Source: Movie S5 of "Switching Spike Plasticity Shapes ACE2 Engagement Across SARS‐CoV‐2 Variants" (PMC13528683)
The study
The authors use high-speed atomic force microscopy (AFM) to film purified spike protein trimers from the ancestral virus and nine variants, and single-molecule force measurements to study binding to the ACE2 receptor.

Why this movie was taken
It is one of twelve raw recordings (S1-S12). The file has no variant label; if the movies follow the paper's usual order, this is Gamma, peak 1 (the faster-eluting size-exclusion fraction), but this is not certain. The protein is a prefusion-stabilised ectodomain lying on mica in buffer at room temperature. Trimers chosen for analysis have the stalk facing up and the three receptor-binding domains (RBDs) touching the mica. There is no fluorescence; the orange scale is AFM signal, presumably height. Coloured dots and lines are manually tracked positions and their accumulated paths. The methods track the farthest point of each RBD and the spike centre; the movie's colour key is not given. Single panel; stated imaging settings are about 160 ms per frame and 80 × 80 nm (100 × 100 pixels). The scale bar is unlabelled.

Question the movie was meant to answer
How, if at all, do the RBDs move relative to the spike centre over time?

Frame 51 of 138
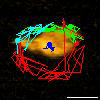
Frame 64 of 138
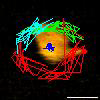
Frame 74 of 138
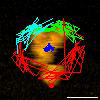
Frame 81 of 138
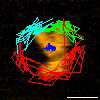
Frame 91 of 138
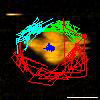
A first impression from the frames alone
A very large lobe separates as a dumbbell, joined only by a thin low neck, then comes back. In frames 74-81 the far lobe is not a thin RBD-tipped arm. In frame 75 it spans very roughly 20 nm, against about 24 nm for the rest of the spike, and a dark gap or low bridge lies between them. The remaining body stays rounded instead of collapsing, and by frame 83 the lobe is back on its old side, next to the body. An RBD is only about 4-5 nm across, so even with tip broadening this seems too large for RBD up/down hinging. It suggests that most of one S1, or a whole loosened protomer, opens out and returns within seconds. That would be reversible breathing of the trimer rather than RBD motion. Which part moves, and whether the neck is a real linker, is inference.

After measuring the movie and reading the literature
Spike protein briefly swings out a large lobe
In a force-microscope movie of one coronavirus spike, about a third of the visible outline swings out as a lobe on a low neck and is back beside the body within about 1.5 seconds; this also happens earlier in the movie and fits the known wide swinging of spike arms, and which part of the protein moves was not tested.

Untested first: no measurement here identifies which part of the spike moves. That needs raw heights, a calibrated tip and protomer-locked spikes, none of which an overlaid colour AVI provides.

A purified spike on mica was filmed to see how its three receptor-binding arms move. The first reader noticed that, around frames 74-81, one arm looked far too big to be an arm. The picture is correct. In 4 of the 10 frames 74-83 (74, 75, 78, 79) a lobe covering 26-34% of the footprint (about 240-320 square nanometres) sits beyond a narrow, lower neck. The lobe survives four thresholds, and the dip in the neck is visible in pixels free of tracking lines. By frame 83 the arm is back beside the body. In frames 76, 77 and 80 the connection is broad, so the dumbbell is intermittent.

It is not a unique separation. Lobes of similar size appear at frames 20, 23, 28 and 40, with a diagonal neck in frame 28. That argues against a passing molecule or a pure scan-line artefact, although motion within a 160 ms scan could deepen single gaps.

Does the lobe exceed one receptor-binding domain? Probably, by inference. A simple model gives 324 pixels for a 5 nm domain even with a 10 nm tip; the four lobes cover 378-494. In another movie, S4, flagged lobes have a median of 191 pixels on a spike of only slightly smaller footprint. Several measurements go the other way. S4 is the lowest comparator: checked lobes in S6 and S7 cover 252 and 238 pixels, and the filter flagged lobes of 20-45% in 35 of 74 S1 frames and 31 of 116 S6 frames, many of them unreliable cuts but perhaps not all. The trails hide 32-41% of the spike in frames 74-81, and the footprint grows as the lobe appears, as motion smear or unstacking would also produce. A whole protomer is not shown. Pinched lobes were confirmed by eye in 3 of 5 other movies, and not in compact S12.

The paper treats this motion as RBD movement. The tip distance, 25-28 nm by eye, is within its gamma-1 range, maximum 39 nm, and it already suggests an opened trimer for the faster-eluting fraction. Its figures could not be viewed. Zhu et al. reported the same arc-like swings, and ensemble data support reversible trimer loosening. What remains new is the size of the moving lobe in one molecule: a modest case of a known behaviour.

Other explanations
1. RBD alone, inflated by a blunt tip and motion smear: about 30%. For: mean speed ~41 nm/s is ~6.6 nm per frame; the lobe's minor axis (14-17 nm) matches a 5 nm domain with an 8-10 nm tip (14.7-16.2 nm). Against: that model gives 324 px at a 10 nm tip, below all four areas (378-494 px), and does not give 19-25 nm long axes without smear.
2. A whole loosened protomer splaying open: about 12%. For: fraction near one third; loose open trimers reported for the gamma spike and for faster-eluting fractions. Against: HexaPro favours the compact form; 2-D footprint is not mass; no S2 marker; fractions near a third also flagged in other movies.
3. Stalk, or a spike tipped sideways: about 4%. For: sideways spikes with the stalk on mica are documented; the bright centre fades in mid-movie. Against: the authors selected stalk-up molecules and the lobe follows the red arm.
4. A passing separate molecule: about 2%. For: footprint rises by about the lobe's area at f73-74. Against: same-sized attached lobes at frames 20-28; no approach or departure seen.
5. Scan-line artefact as the whole event: about 2%. For: necks in f74 and f78-81 lie along the fast axis. Against: diagonal necks in f28 and f75; the neck persists at all four thresholds. It may still deepen single gaps such as f78.

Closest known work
Nearest: PMC9789309 (Zhu 2022, opened). Same HS-AFM assay on Wuhan-1 spike: three fully opened RBDs, arc-like motion, 10-20 nm extension, 40-45 nm/s, opening about twice the cryo-EM value, sideways spikes too. Same: large swinging, returning arms on mica. Left as new: only the size of the moving lobe and its intermittent low neck, in one molecule.
PMC10543594 (Sci Rep 2023, opened): SEC, AUC and HDX support reversible exchange between compact and loosely associated trimers, gamma favouring loose and HexaPro compact; cites Costello 2022 on reversible open-trimer sampling. Same idea as the reader's; ensemble data, no movies of single molecules in the passages read.
PMC10573103 (AUC open/closed trimers) and PMC7883093 (HS-AFM of S1): abstracts only. Costello 2022 not read.

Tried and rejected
First overlay mask (dilated) hid about half the blob and was replaced. A distance-transform lobe finder missed obvious lobes such as frame 75 and was dropped. The minimum-width cut finds lobes seen by eye (f28, f74, f75, f78, f79) but cuts the wrong piece in others (f76, f77, f80, many S1 and some S6 frames), so only cuts checked by eye support the claim. The idea that S5 lobes are uniquely large was dropped, because S1 and S6 were also flagged. Automatic red-dot tracking locked onto old trails and was not used. Figures could not be opened.

